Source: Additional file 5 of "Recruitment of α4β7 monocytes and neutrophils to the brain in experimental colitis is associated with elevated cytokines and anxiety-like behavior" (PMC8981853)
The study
The authors give C57BL/6J mice dextran sodium sulfate (DSS) in drinking water to cause colitis, then on day 7 film blood cells in surface (pial) vessels of the parietal cortex in anaesthetised mice, through thinned skull, to study how leukocytes interact with the vessel wall.

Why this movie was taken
It compares two treatments in colitic female mice, injected 18–22 h before imaging. Top panel: "Colitis + IgG2c", isotype control antibody. Bottom panel: "Colitis + anti-Ly6C", antibody given to deplete circulating monocytes. Labelled antibodies were injected intravenously just before imaging: Ly6G (red) marks neutrophils, Ly6C (blue) marks monocytes. Spinning disk confocal, 20x water objective. Frame rate is given as 7 frames per second; the paper does not say whether this is capture or playback, and no clock is printed. Scale bar 25 µm. The authors call cells rolling if slower than red blood cells, adherent if stationary for 30 s or longer.

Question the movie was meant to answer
How do neutrophils and monocytes behave along the vessel wall in each treatment, and do the two panels differ?

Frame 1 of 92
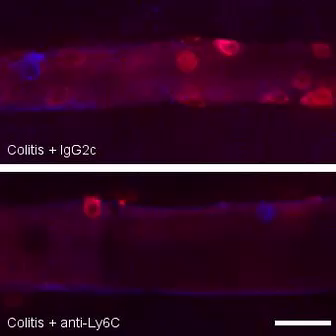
Pial vessels over the cortex are lined by endothelium that normally lets leukocytes sweep past. In other inflamed vascular beds, activated endothelium displays selectins that catch leukocytes and let them roll, then chemokines and integrin ligands such as ICAM-1 arrest them, mostly in venules. Here colitis is the distant inflammatory trigger, and the experiment asks whether giving anti-Ly6C changes this traffic in the brain's vessels.

The IgG2c vessel, about 25 µm across, already holds many neutrophils: roughly eight Ly6G-positive cells, several against the wall. Some are flattened along it, which suggests adhesion and spreading, while rounder ones may be rolling; one frame cannot separate these. Rim-like Ly6G staining fits antibody bound to the cell surface. One clear Ly6C-positive cell, probably a monocyte, lies upstream or downstream of them; flow direction is not yet known.

The wider anti-Ly6C vessel, about 38 µm, holds one clear neutrophil at the wall, a small Ly6G-positive fragment and one Ly6C-positive cell, so some labelled cells remain. Ly6C signal also lines both vessels, probably endothelial, since mouse brain endothelium can express Ly6C. Residual depleting antibody could mask Ly6C on monocytes, so a weak signal alone would not prove their absence.

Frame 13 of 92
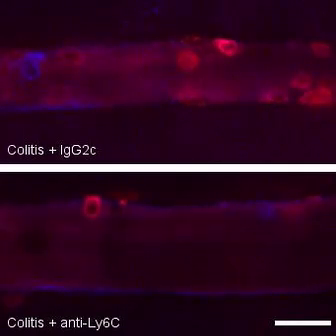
The IgG2c vessel shows two neutrophil behaviours side by side: residents hold on against flow while others are swept past. None of the residents moves by more than a small fraction of its own diameter, including the rounder cells I had suggested might be rolling, so arrest now fits them better. If 7 frames per second is the capture rate, about 1.7 s has passed, time for even a 10 µm/s roller to cover more than one cell length. In other venules, such holding comes from β2 integrins bound to endothelial ICAM-1; that is probable here but not shown, and the interval is too short for the authors' 30 s definition.

Two more Ly6G-positive cells, one sharp and one blurred, appear away from the wall for a single frame, and a fainter one flashes earlier. Leaving view so fast needs more than about 200 µm/s, which fits free flow without tethering, unless they left focus.

The Ly6C-positive cell in this vessel also stays put, as does the anti-Ly6C vessel's single clear neutrophil. That vessel's Ly6C-positive cell dims progressively without clear travel, probably because it shifts out of focus; bleaching is possible, and depletion or detachment cannot be inferred.

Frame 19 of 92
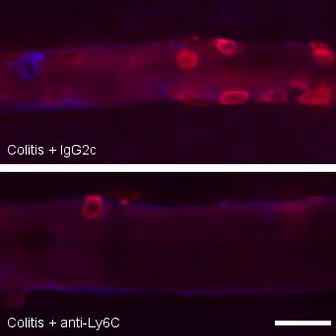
Neutrophils are still being recruited onto the IgG2c vessel wall. One Ly6G-positive cell enters view partway through the interval, travels about 5 and then 11 µm in successive frames, and nearly stops beside a neutrophil already held at the wall. If 7 frames per second is the capture rate, it falls from roughly 40–80 µm/s to under 10 µm/s. Such braking fits selectin tethering giving way to firmer integrin bonds, or capture by the resident neutrophil through L-selectin–PSGL-1, though the two could merely overlap in depth. Its path shows flow running from the Ly6C-positive cell toward the neutrophil cluster, placing that cell upstream.

On the opposite wall, a second neutrophil arrives along the endothelium. It is probably the faint, blurred Ly6G signal that advances about 17–24 µm per frame, or 120–170 µm/s, and in the last frame it is sharp, elongated and about 13 µm long. It may be stretched by shear while tethered, but whether it rolls or stays is not yet shown.

The other neutrophils and the Ly6C-positive cell here hold position. In the anti-Ly6C vessel, the neutrophil also holds and the Ly6C-positive cell fades nearly to background in place. A diffuse Ly6C signal shows at that vessel's upstream edge in the last frame, perhaps an arriving monocyte.

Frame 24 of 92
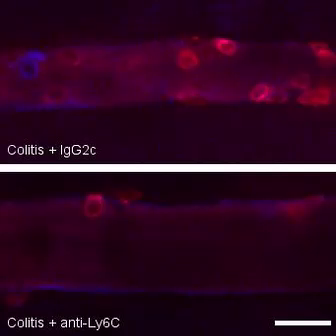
The elongated neutrophil in the IgG2c vessel brakes sharply and then comes to a stop. It advances only about 2 µm, jumps about 8 µm in the next frame, and holds for the last few, just upstream of a flattened resident neutrophil. At 7 frames per second captured, that is roughly 15, then 55–60 µm/s, then almost nothing, after arriving at over 100 µm/s. This fits selectin bonds forming, breaking and re-forming as it rolls, followed by β2-integrin braking or contact with the neighbour; under half a second of holding cannot show firm adhesion.

During the jump its body shortens from about 13 to 8 µm and stands further into the lumen. Probably a rear attachment under shear let go and the cell recoiled, though rotation of a flattened cell would look similar. Its path supports the inferred flow direction.

The other neutrophils and the Ly6C-positive cell there hold, including the neutrophil that stopped on the opposite wall. A diffuse Ly6C haze shows for one frame on the lumen side of the downstream cluster, possibly a monocyte passing out of focus. In the anti-Ly6C vessel, the single clear neutrophil stays arrested and no clear newcomer joins it.

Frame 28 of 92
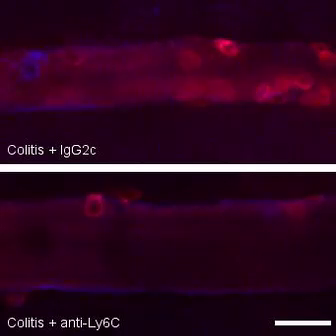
Capture in the IgG2c vessel is reversible: a neutrophil brakes hard at the wall, then appears to slip on past the cell that stopped it. An elongated Ly6G-positive cell enters view, covers about 30 µm in one frame, then only 3–4 µm as it meets a held neutrophil. If 7 frames per second is the capture rate, it slows from about 200 to 25 µm/s, fitting near-wall flow giving way to brief selectin or cell-cell tethering.

Next, that spot empties and Ly6G signal spreads over the held cell's lumen side, bridging to a downstream neighbour. Probably the same cell lost its tether and is being pushed over the cluster, though a second cell could have arrived. The held neutrophil resists this, implying stronger attachment. A blurred Ly6G-positive cell flashes beside the bright resident on the other wall, and diffuse Ly6G streaks appear upstream, so several more neutrophils are probably passing, too fast or too deep to resolve.

A diffuse Ly6C-positive cell without Ly6G also shows for a single frame near the downstream end of this vessel. It is probably a monocyte carried past rather than caught. In the anti-Ly6C vessel, the neutrophil holds and no clear newcomer arrives.

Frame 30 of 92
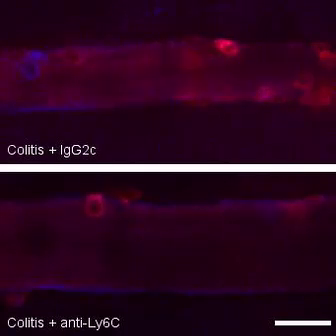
The neutrophil that slipped past the held cell in the IgG2c vessel has let go completely, so its contact was a brief tether that never matured into arrest. The Ly6G bridge over the held cell is gone one frame later. If 7 frames per second is the capture rate, leaving view downstream needs more than about 150 µm/s, near free flow, although lifting out of focus would look similar. The upstream Ly6G streaks along the same wall also clear in that frame, which supports fast passing cells rather than adherent ones.

The held neutrophil keeps its place, so its bonds, probably β2 integrin, outlasted the collision. It shows some Ly6C signal too; neutrophils are known to carry moderate Ly6C, though endothelium beneath could contribute. The downstream neighbour dims without clear travel, perhaps tilting or leaving focus.

The Ly6C-positive cell there and the anti-Ly6C vessel's neutrophil hold, with no clear newcomer in the latter vessel.

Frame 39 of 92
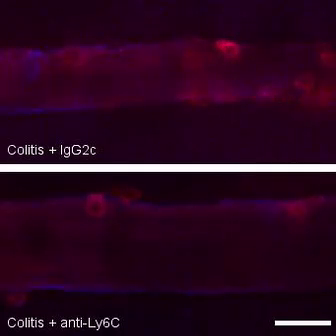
The IgG2c vessel is in a quiet spell for neutrophils: its residents stay bound while no clear Ly6G-positive newcomer is captured or seen passing. The bright neutrophil on one wall and the downstream cluster keep their places, about 5.4 s into the movie if 7 frames per second is the capture rate. That strengthens the case for integrin-supported arrest over slow rolling, though it remains far short of 30 s. The absence of arrivals over about 1.3 s suggests that neutrophil recruitment here is intermittent.

Monocytes probably still pass. A diffuse Ly6C patch, about one blurred cell across and without Ly6G, shows for one frame some 50 µm downstream of the resident Ly6C-positive cell, so whatever carried it was not held. A fainter Ly6C haze near the Ly6C-tinged held neutrophil in the last frame could be another, but is too diffuse to identify.

The upstream Ly6C-positive cell loses its clear rim and fades in place, without travelling. Because similar fading occurred earlier in the anti-Ly6C vessel, it probably reflects focus or bleaching rather than depletion.

In the anti-Ly6C vessel, the clear neutrophil also holds, somewhat dimmer, and a blurred Ly6G-positive patch at the same wall downstream stays put, possibly a second, out-of-focus neutrophil.

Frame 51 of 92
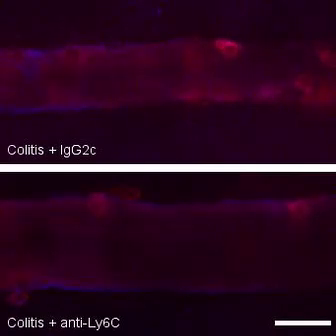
Another monocyte probably passes through the IgG2c vessel without being captured. A rounded Ly6C-positive cell, brighter than the earlier haze, shows beside the wall about 45–50 µm downstream of the resident Ly6C-positive cell, and it is absent just before and after. At 7 frames per second captured, crossing the rest of the view within one frame would need more than about 600 µm/s, far too fast for rolling and within the range of free flow, although it could instead have left focus.

The resident Ly6C-positive cell regains its signal in place and then dims again, so focus explains its earlier fading better than bleaching or loss. The bright neutrophil and the downstream cluster hold to about 7 s, consistent with integrin-supported arrest.

In the anti-Ly6C vessel, the clear neutrophil blurs in place while the downstream Ly6G patch sharpens into a probable second wall-bound neutrophil. A rim-stained Ly6G-positive cell also stays just beyond the opposite wall's Ly6C line, perhaps in a branch or another plane; intravenous labelling makes extravasation uncertain. My earlier single-neutrophil count was therefore probably too low.

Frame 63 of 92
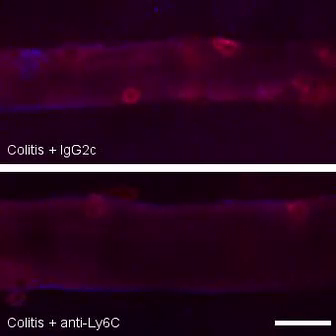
The IgG2c vessel's quiet spell ends when its endothelium probably captures a neutrophil directly. A Ly6G-positive cell appears along the wall opposite the bright resident, advances about 22 µm, then stops and holds to within about 0.5 µm. If 7 frames per second is the capture rate, it falls from an average near 75 µm/s to almost nothing for roughly 0.9 s. No labelled neutrophil lies within about 20 µm downstream, so this stop needs no labelled neighbour, unlike the earlier ones.

Abrupt braking fits selectin tethering followed quickly by chemokine-triggered β2-integrin binding, though a strong selectin tether could also hold this briefly. The cell, oval on arrival, becomes round at about 8 µm, so it has not visibly flattened like some residents.

Those residents hold to about 9 s, and the upstream Ly6C-positive cell brightens in place, supporting focus change. In the anti-Ly6C vessel, both wall neutrophils hold and no clear newcomer arrives.

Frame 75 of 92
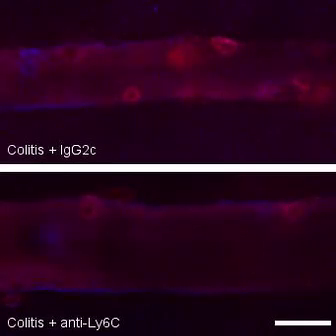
The IgG2c endothelium probably catches another neutrophil, against one already held. A bright, elongated Ly6G-positive cell passes over the upstream Ly6C-positive cell, covers about 42 µm in the next frame and about 26 µm in the one after, then stays as a blurred cell just short of the bright resident. If 7 frames per second is the capture rate, it slows from roughly 300 to 180 µm/s to almost nothing, and has held for about 0.6 s. It sits about 5 µm upstream of a round resident that has blurred out of focus since the start, and Ly6G signal there jumps within one frame while neighbouring cells do not brighten. That favours arrival over refocusing, and the blur puts it probably on the near or far wall.

Another neutrophil is not caught: a blurred Ly6G-positive cell in midvessel is followed one frame later by one about 60 µm downstream at the edge of view, which if the same cell means over 400 µm/s. The neutrophil captured earlier still holds, now about 2.6 s, and remains round, favouring integrin bonds over a passing tether.

In the anti-Ly6C vessel, a diffuse Ly6C-positive cell, probably a surviving monocyte, enters and travels about 16 µm in two frames, near 57 µm/s. That seems slow for free flow in midstream, so it may be rolling on the near or far wall, out of focus. A small Ly6C-positive body also slides about 8 µm along the opposite wall in one frame, then disappears. Depletion therefore looks incomplete. The neutrophils there shift slightly together, as tissue motion would produce, and remain attached.

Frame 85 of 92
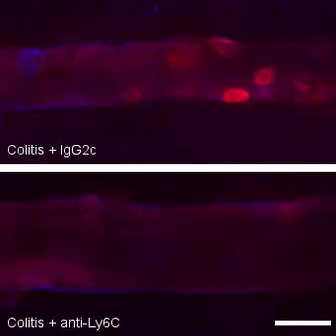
The neutrophil recently captured by the IgG2c endothelium withstands a collision, as the earlier resident did, so its bonds are already strong, probably through β2 integrin. A bright, elongated Ly6G-positive cell arrives against its upstream side, and a frame later a Ly6G-positive cell sits on its lumen side. Probably the newcomer was pushed over it. In the next frame that spot is clear and two blurred Ly6G signals lie downstream; one frame on there are two bright neutrophils 40–55 µm away, one about 12 µm long along the wall, the other rounder, beside the Ly6C-tinged resident. One is probably the cell that slipped past, averaging roughly 150–190 µm/s if 7 frames per second is the capture rate; whether either has stopped is unknown. Another blurred neutrophil flashed past in midvessel earlier. The blurred cell beside the bright resident stays, now about 2 s, favouring capture.

In the anti-Ly6C vessel, the diffuse Ly6C-positive cell advances about 42 µm at an average near 38 µm/s, which keeps an out-of-focus roller possible. Then the signal divides: a diffuse patch lingers while a fainter, compact Ly6C-positive spot appears about 20–35 µm ahead and moves on near 100 µm/s. A second monocyte may have emerged, or the first broke loose and the patch is image residue. The wall neutrophils hold, and no clear neutrophil joins them.

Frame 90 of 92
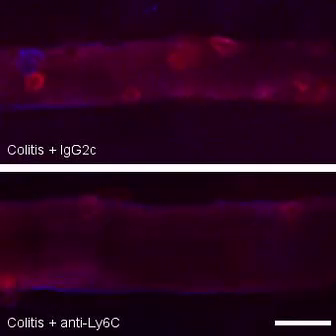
Two more neutrophils pass through the IgG2c vessel without being captured: both bright cells are gone one frame later, so neither had stopped. If 7 frames per second is the capture rate, leaving view needed more than about 220–310 µm/s, near free flow. A downstream resident brightens briefly as they vanish, perhaps overlain by one of them. The captured neutrophil remains round and holds for about 4.7 s, and the blurred one for about 2.7 s, so arrest is selective. At the end, a rounded neutrophil appears against the Ly6C-positive cell, but one frame cannot separate tethering from overlap in passing.

In the anti-Ly6C vessel, the compact Ly6C-positive spot covers about 38 µm in three frames, near 90 µm/s, then disappears near the downstream edge, while fainter, diffuse Ly6C signal trails behind it. If the two are separate monocytes, the faster one is drifting or only loosely tethered and says nothing about whether the slower one rolls; if they are one cell, steady rolling becomes less likely. A clear Ly6G-positive newcomer appears at the upstream end of the wall in the last frame, so neutrophils still reach this vessel; capture is not shown.

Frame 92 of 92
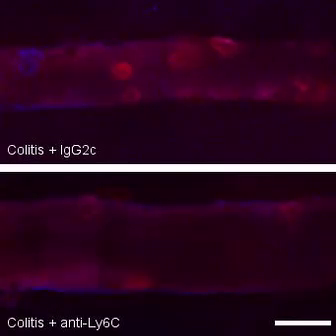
A neutrophil in each vessel travels on without being captured. In the IgG2c vessel, the neutrophil beside the Ly6C-positive cell leaves at once, so it was overlapping or only fleetingly touching. It covers about 17, then 23 µm (roughly 120 and 160 µm/s if 7 frames per second is the capture rate), stays near the middle of the vessel as seen from above, and comes alongside the captured round neutrophil without touching it. That cell still holds, at about 5 s, as do the other residents.

In the anti-Ly6C vessel, the newcomer keeps close to the wall but covers about 58 µm in two frames, near 200 µm/s, so the endothelium has not slowed it enough to suggest rolling. Both wall neutrophils there remain bound.

Over about 13 s, the IgG2c vessel held and captured more neutrophils, but many more also reached it, so fewer captures after anti-Ly6C could partly reflect fewer arrivals. Monocyte loss might reduce endothelial activation, though anti-Ly6C could act on neutrophils or endothelium directly. One vessel per treatment, of different widths, cannot settle this, and no cell could meet the 30 s criterion.

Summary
In other inflamed venules, endothelium slows leukocytes with selectins and arrests them through β2 integrins; colitis probably triggers similar steps here. The movie shows the behaviour, not the molecules. Times assume capture at 7 frames per second (about 13 s total).

The IgG2c vessel begins with about eight neutrophils, and most stay put. About a dozen more arrive and roughly four stop: one near 2.4 s beside a resident, one near 3 s after moving in jumps, a round one near 8 s that holds for about 5 s and withstands a collision, and one near 10 s that blurs against an out-of-focus resident and holds to the end. The last appears in one frame, about 5 µm upstream of the resident, while neighbours do not brighten, so arrival is likelier than refocusing. At about 4 s one brakes against a held cell, then slips away; others pass at 100 to over 400 µm/s. One Ly6C-positive cell, probably a monocyte, remains in place, and diffuse Ly6C-positive cells flash past.

In the anti-Ly6C vessel, two probable wall neutrophils persist. An initial Ly6C-positive cell fades in place, one or two others drift through from about 10 s, and a neutrophil passes uncaptured near 13 s.

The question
The movie answers partly. In the IgG2c vessel, neutrophils hold, arrive in jumps, stop or pass (frames 1, 10, 24, 28–30, 63 and 69–92). In the anti-Ly6C vessel, fewer hold (frames 1, 24, 39 and 75), and the one clear newcomer travels on (90–92). Thus the panels differ in neutrophils held, captured and also delivered, so supply and adhesion cannot be separated. Monocytes mostly pass: one stays in the IgG2c vessel while others flash by (27, 34 and 41), and Ly6C-positive cells still appear after anti-Ly6C (1, 19 and 72–90), so depletion looks incomplete. In the paper's companion neutrophil movie, a vessel from a non-colitic mouse shows no resolved neutrophil while a colitic one holds about seven. One vessel per treatment, of unequal width and with shifting focus, cannot establish a treatment effect, and 13 s cannot satisfy the 30 s criterion.

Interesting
1. Held neutrophils may act as brakes for newcomers (frames 19, 24, 28, 71 and 82). This could reflect secondary capture through L-selectin, which binds PSGL-1 on other leukocytes [PMC5437312], or simple crowding. The round cell near 8 s stopped without a labelled neighbour. Confidence is moderate for contact, low for mechanism. Test: map stopping sites in fast three-dimensional imaging, with and without PSGL-1 or L-selectin blockade.

2. Ly6C lines both vessels, as it does mouse vasculature including brain [PMC8744623], and several neutrophils show a Ly6C rim (frame 19), unless the channels overlap. The treatment antibody might therefore act on endothelium or neutrophils, not just monocytes. Confidence is fairly high for the lining, low for an effect. Test: detect bound treatment antibody on each cell type, and compare monocyte removal that does not target Ly6C.

3. Ly6G-positive cells sit just beyond the Ly6C-lined walls of the anti-Ly6C vessel (frames 24, 39 and 75). They could lie in another vessel or be leaving the blood; intravenous labelling favours the former. Confidence in extravasation is low. Test: z-stacks with a luminal dye and basement-membrane stain.

